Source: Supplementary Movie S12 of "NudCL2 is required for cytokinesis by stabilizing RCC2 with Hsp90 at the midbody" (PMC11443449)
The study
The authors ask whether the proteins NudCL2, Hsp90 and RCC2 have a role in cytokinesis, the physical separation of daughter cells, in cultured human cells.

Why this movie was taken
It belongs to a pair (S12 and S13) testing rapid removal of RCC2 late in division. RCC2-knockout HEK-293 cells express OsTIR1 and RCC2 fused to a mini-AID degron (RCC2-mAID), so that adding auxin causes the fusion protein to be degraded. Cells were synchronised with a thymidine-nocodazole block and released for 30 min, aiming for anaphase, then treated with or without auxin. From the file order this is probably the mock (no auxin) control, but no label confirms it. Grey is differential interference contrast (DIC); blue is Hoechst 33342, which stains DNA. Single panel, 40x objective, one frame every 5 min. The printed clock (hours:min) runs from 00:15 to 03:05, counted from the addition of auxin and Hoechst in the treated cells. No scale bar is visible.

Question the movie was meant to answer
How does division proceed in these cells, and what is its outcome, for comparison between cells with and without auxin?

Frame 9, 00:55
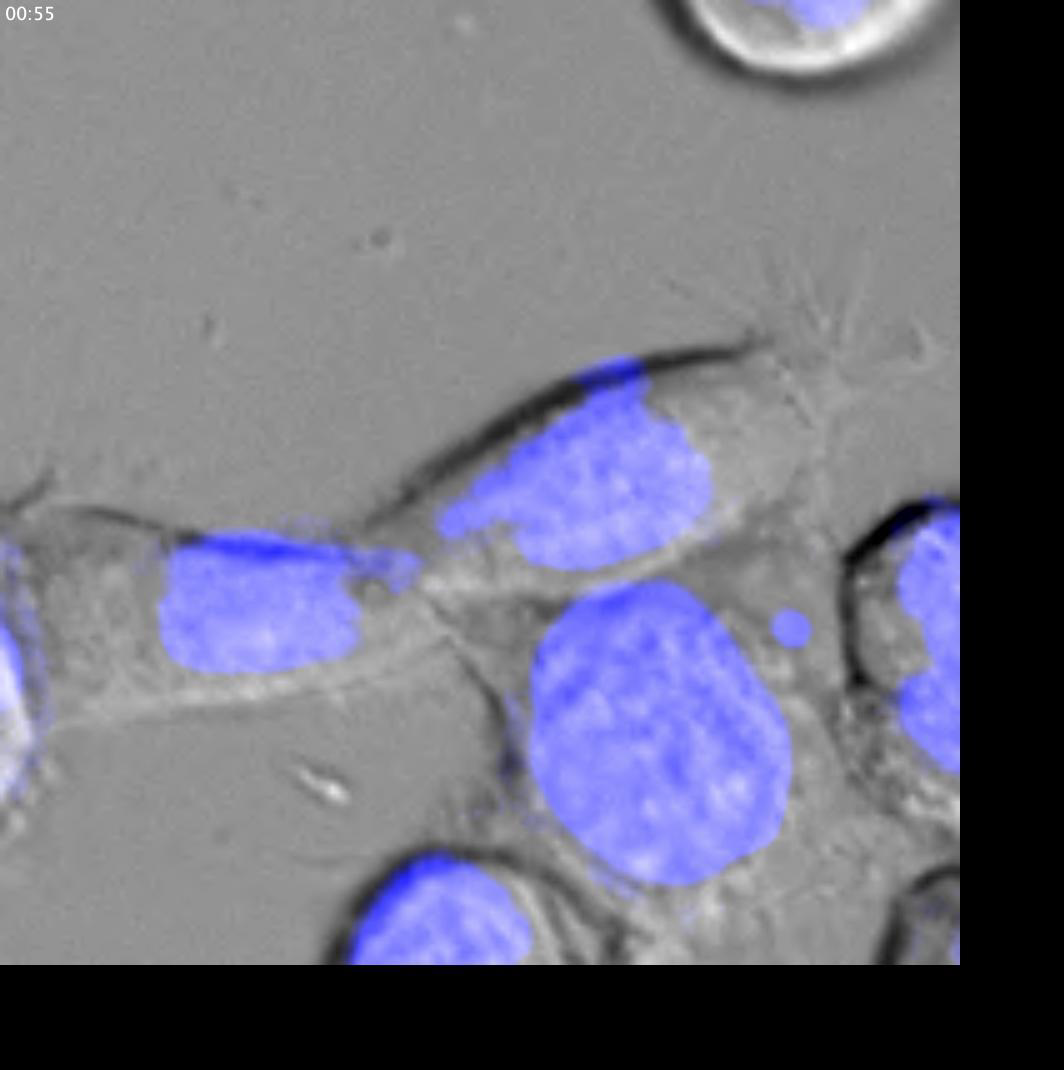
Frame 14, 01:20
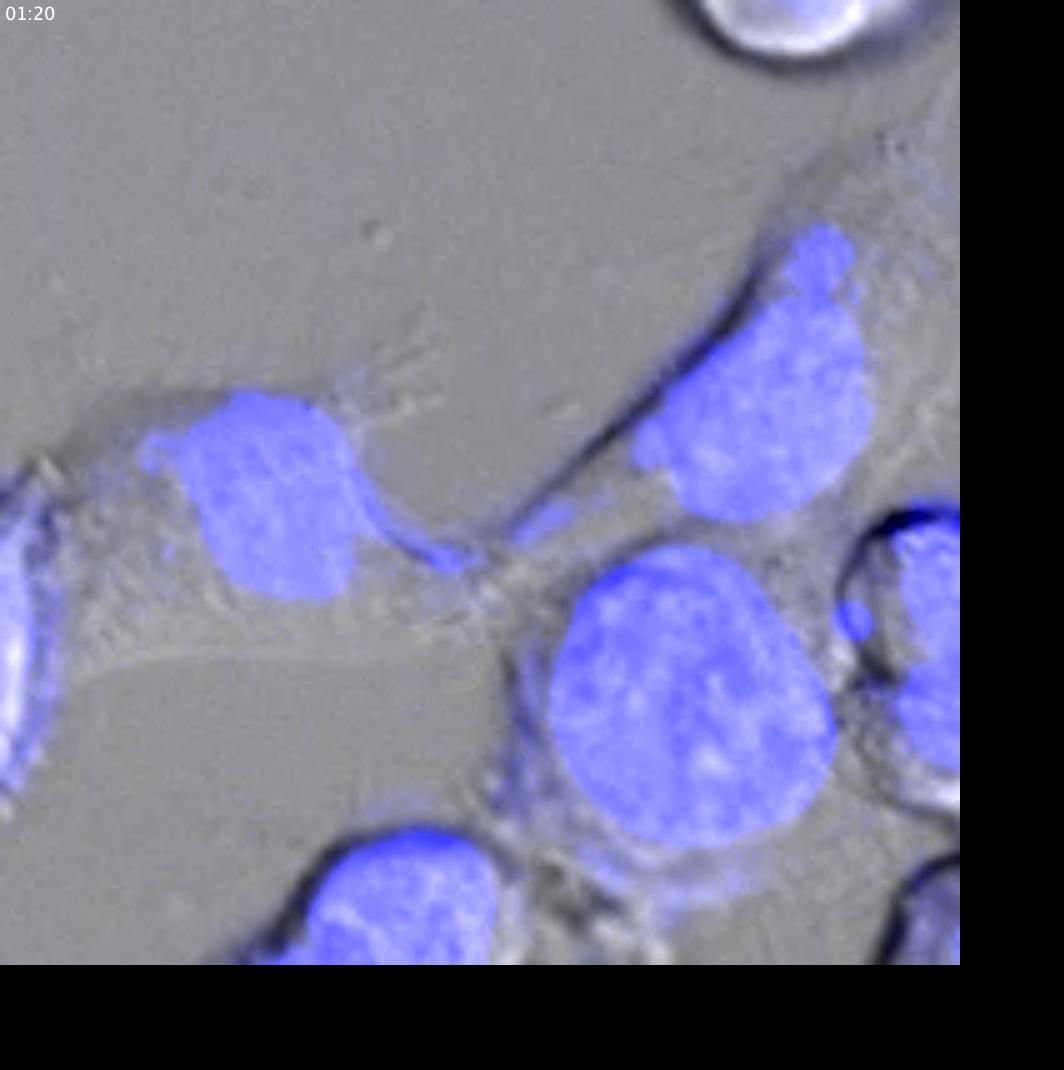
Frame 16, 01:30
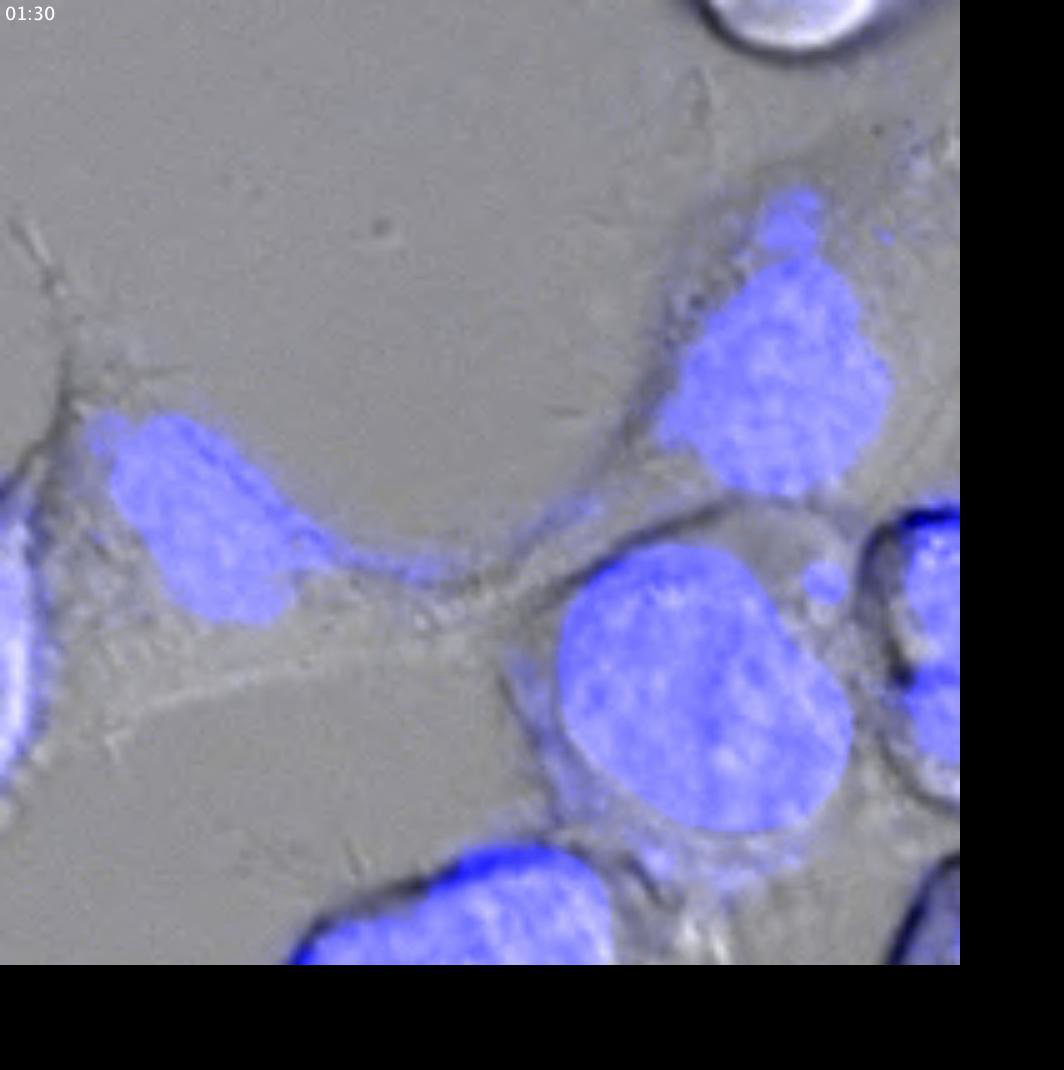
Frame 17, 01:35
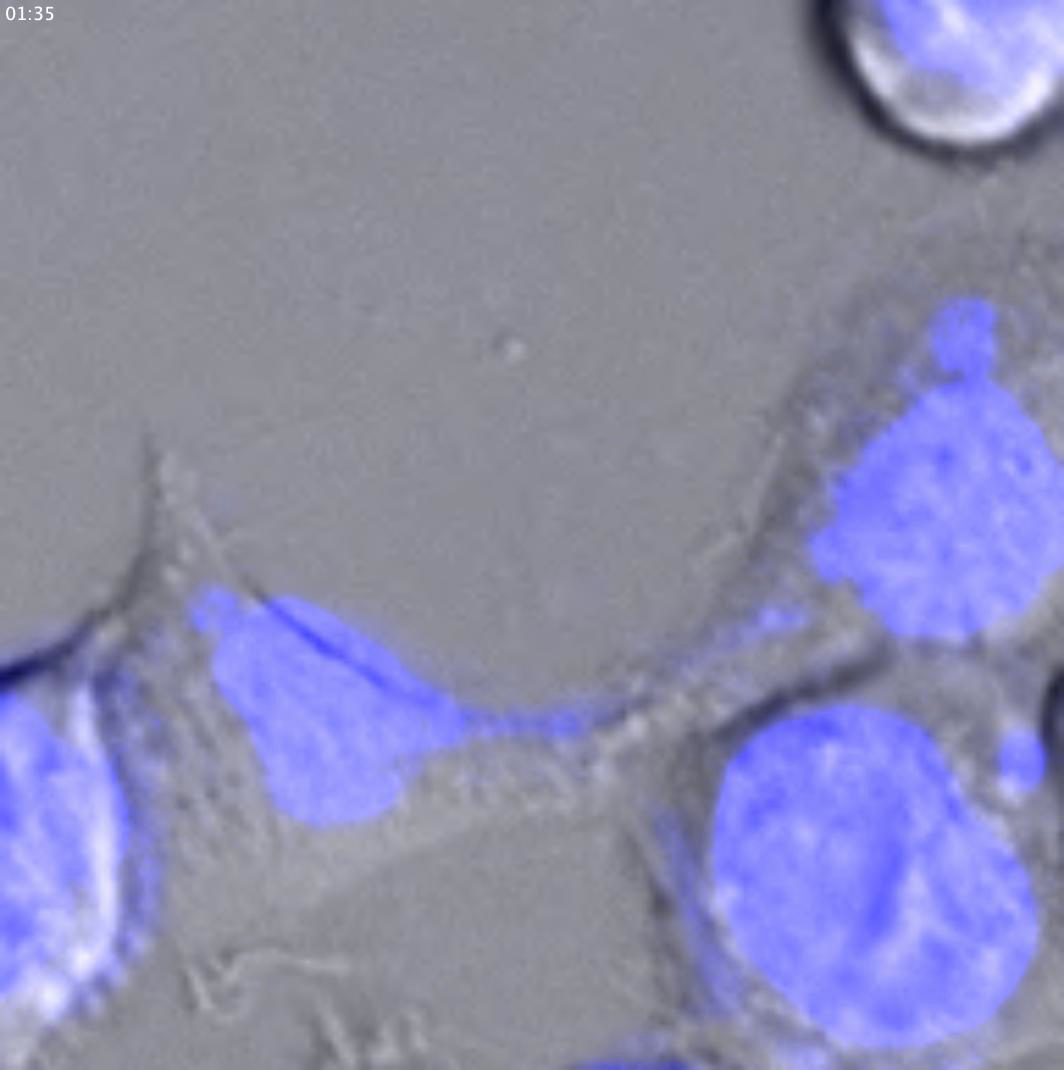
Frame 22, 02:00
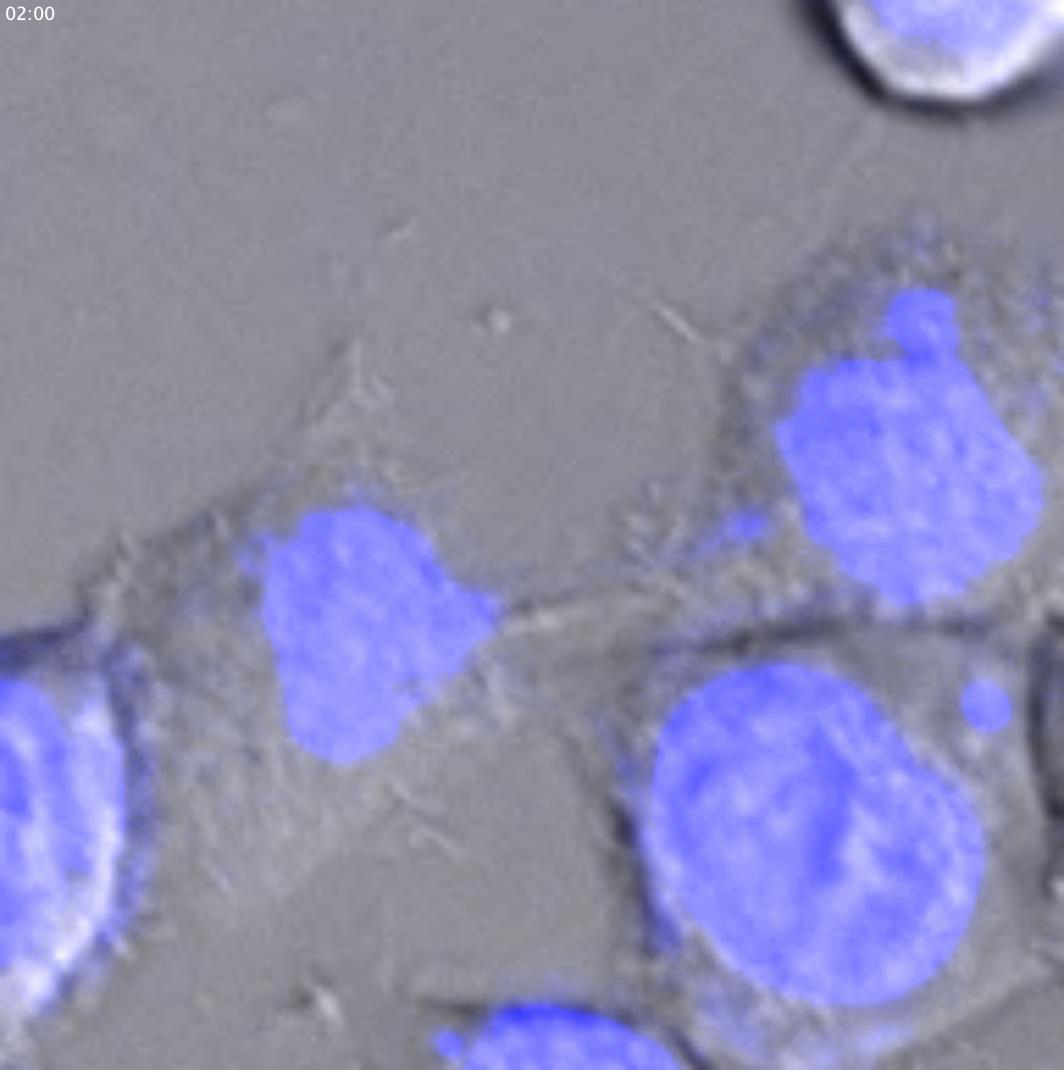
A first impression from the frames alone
Thick neck gives way to a fine strand only as the chromatin tail withdraws. Seen: from about 01:20 to 01:40 a Hoechst-positive tail from a teardrop-shaped left nucleus enters the neck, and a separate DNA segment lies in line on the sister's side. The tail shortens between 01:40 and 02:00. The thick neck is reduced to a fine strand at about 02:00-02:05, when little or no DNA remains in it. Established: in other human cells, chromatin trapped at the division site can delay abscission and stabilise the canal. Inference: DNA clearance may set when the neck can thin. The daughters' weakening pull coincides with the same change, so a mechanical cause fits equally well. The tail also follows the cell's concave free edge, so a contractile edge squeezing the nucleus could produce the teardrop without a true bridge.

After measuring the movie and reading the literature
DNA tail between daughter cells slips back
In one dividing human cell a strand of DNA left between the two daughters stretched and was then drawn back into one nucleus, around the time the wide connection between the cells gave way to a thin thread; one comparison cell thinned late without a visible DNA tail.

Two limits come first. Neck width could not be measured, and Hoechst is too hazy to say whether the final thread is free of DNA. What follows concerns one cell.

After this cell divides, DNA is left between the daughters. By 00:55 a narrow Hoechst-positive tail leaves the left nucleus and almost meets a matching DNA segment on the sister's side. As the daughters move apart the left nucleus becomes a teardrop and its tail lengthens from 113 to 157 px between 01:20 and 01:35. It shortens to 20 px by 02:00 and 7 px by 02:05. The sister keeps her piece as a bud. So the DNA observation is right, but the tail is older than stated. Its near loss at 01:10-01:15 is probably focus or display. The gap between the pieces widens overall but narrows at 01:20 and 01:40, so the time of a lasting break is uncertain.

I favour a chromatin bridge or lagging chromatin that was stretched, parted and drawn back (inference, about 70%). Squeezing by the concave cell edge does not explain a collinear segment in the other cell. At similar nuclear separation the tail is 139 px before the peak and 20 px after it, hinting at a lost anchor, though tail length and distance are not significantly correlated.

The neck claim is weaker. To the eye a broad sheet is replaced by a fine line at about 02:00, with parallel fibres at 02:05-02:10. The coincidence is seen once; cause is untested. Fig 6L identifies this cell as the mock control. In S4, the wild type of Fig S1B, a connection with no visible DNA tail narrows only at about 02:25-02:35 after anaphase, though haze there could hide thin DNA. S9, DIC only and by file order the siRNA control, has a stalk by about 00:50. In S7 the daughters part with no tail and no visible strand. Tails were seen in 0 of 3 other Hoechst movies, by eye. Late narrowing therefore does not seem to need visible trapped DNA, but one cell per condition cannot exclude a partial effect.

The source passages read do not describe the tail, and Fig 6L skips most of it. The nearest paper, PMC8505897, already reports discontinuous, retracting bridges; tension-deformed nuclei and canal stabilisation are also in print. What remains new is a single coincidence. Imaging at 1 min with envelope, membrane and actin markers, in many cells with and without bridges, would settle it.

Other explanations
1. For neck timing: withdrawal of the cytoplasmic sheet and cell movement thin the neck, DNA incidental. About 60%. For: S4 (1 cell) narrows late without a visible tail; several parallel fibres at fr 23-24 look like retraction fibres. Against: none direct, but n = 1 each side. 
2. For neck timing: DNA clearance permits thinning. About 12%. For: same 10-15 min window; known abscission delay by trapped chromatin. Against: S4; no abscission seen. The remainder of neck timing is undecided.
3. For the tail: a contractile edge squeezes the nucleus, no bridge. About 20%. For: tail follows the free edge at fr 14-18 and shortens as the edge flattens. Against: tail precedes the teardrop; a collinear segment lies in the other cell.
4. For the tail: display or focus artefact. Under 5% for fr 14-22 (threshold 35 against background SD 1-2, nine consecutive frames); likely for the fr 12-13 loss.

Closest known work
Nearest: PMC8505897 (opened by keyword): chromosome bridges show discontinuities, often with break markers, and bridge ends retract in live human cells. Same: discontinuous bridge, retraction. Differs: mitotic stages, damage markers; no neck time course in passages read.
PMC12528419 (opened by keyword): nuclei with intact chromatin bridges are elongated by actomyosin- and LINC-dependent tension, less so when the bridge breaks. Same: teardrop that rounds up. Differs: markers, fixed and live sets; no neck-thinning time course in passages read.
PMC8699595 (review, opened by keyword): chromatin in the canal delays abscission and the narrow canal is stabilised until resolution. Same: general proposal. Differs: abscission, not gross neck width.
Abstract only: PMC4855533, PMC7347108, PMC9730121.
Left as new: only the one-cell coincidence of tail withdrawal and loss of the broad sheet, cause untested.

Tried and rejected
Automatic neck width: fails after fr 16 because neighbour and lamella merge with the neck. Residual DNA in the strand: gap-line signal falls at fr 22, but haze is as bright, so not evidence either way. Plain elastic stretch: rank correlation 0.45, p = 0.19 over fr 14-23, with hysteresis; the fr 17 sister is clipped at the frame edge, so its distance is approximate. Steady gap opening from 00:55: contradicted by smaller gaps at fr 14 and 18. S13 as comparison: furrow regresses. Not done: the tail measurement on S4 and S7, whose lack of a tail rests on viewing.

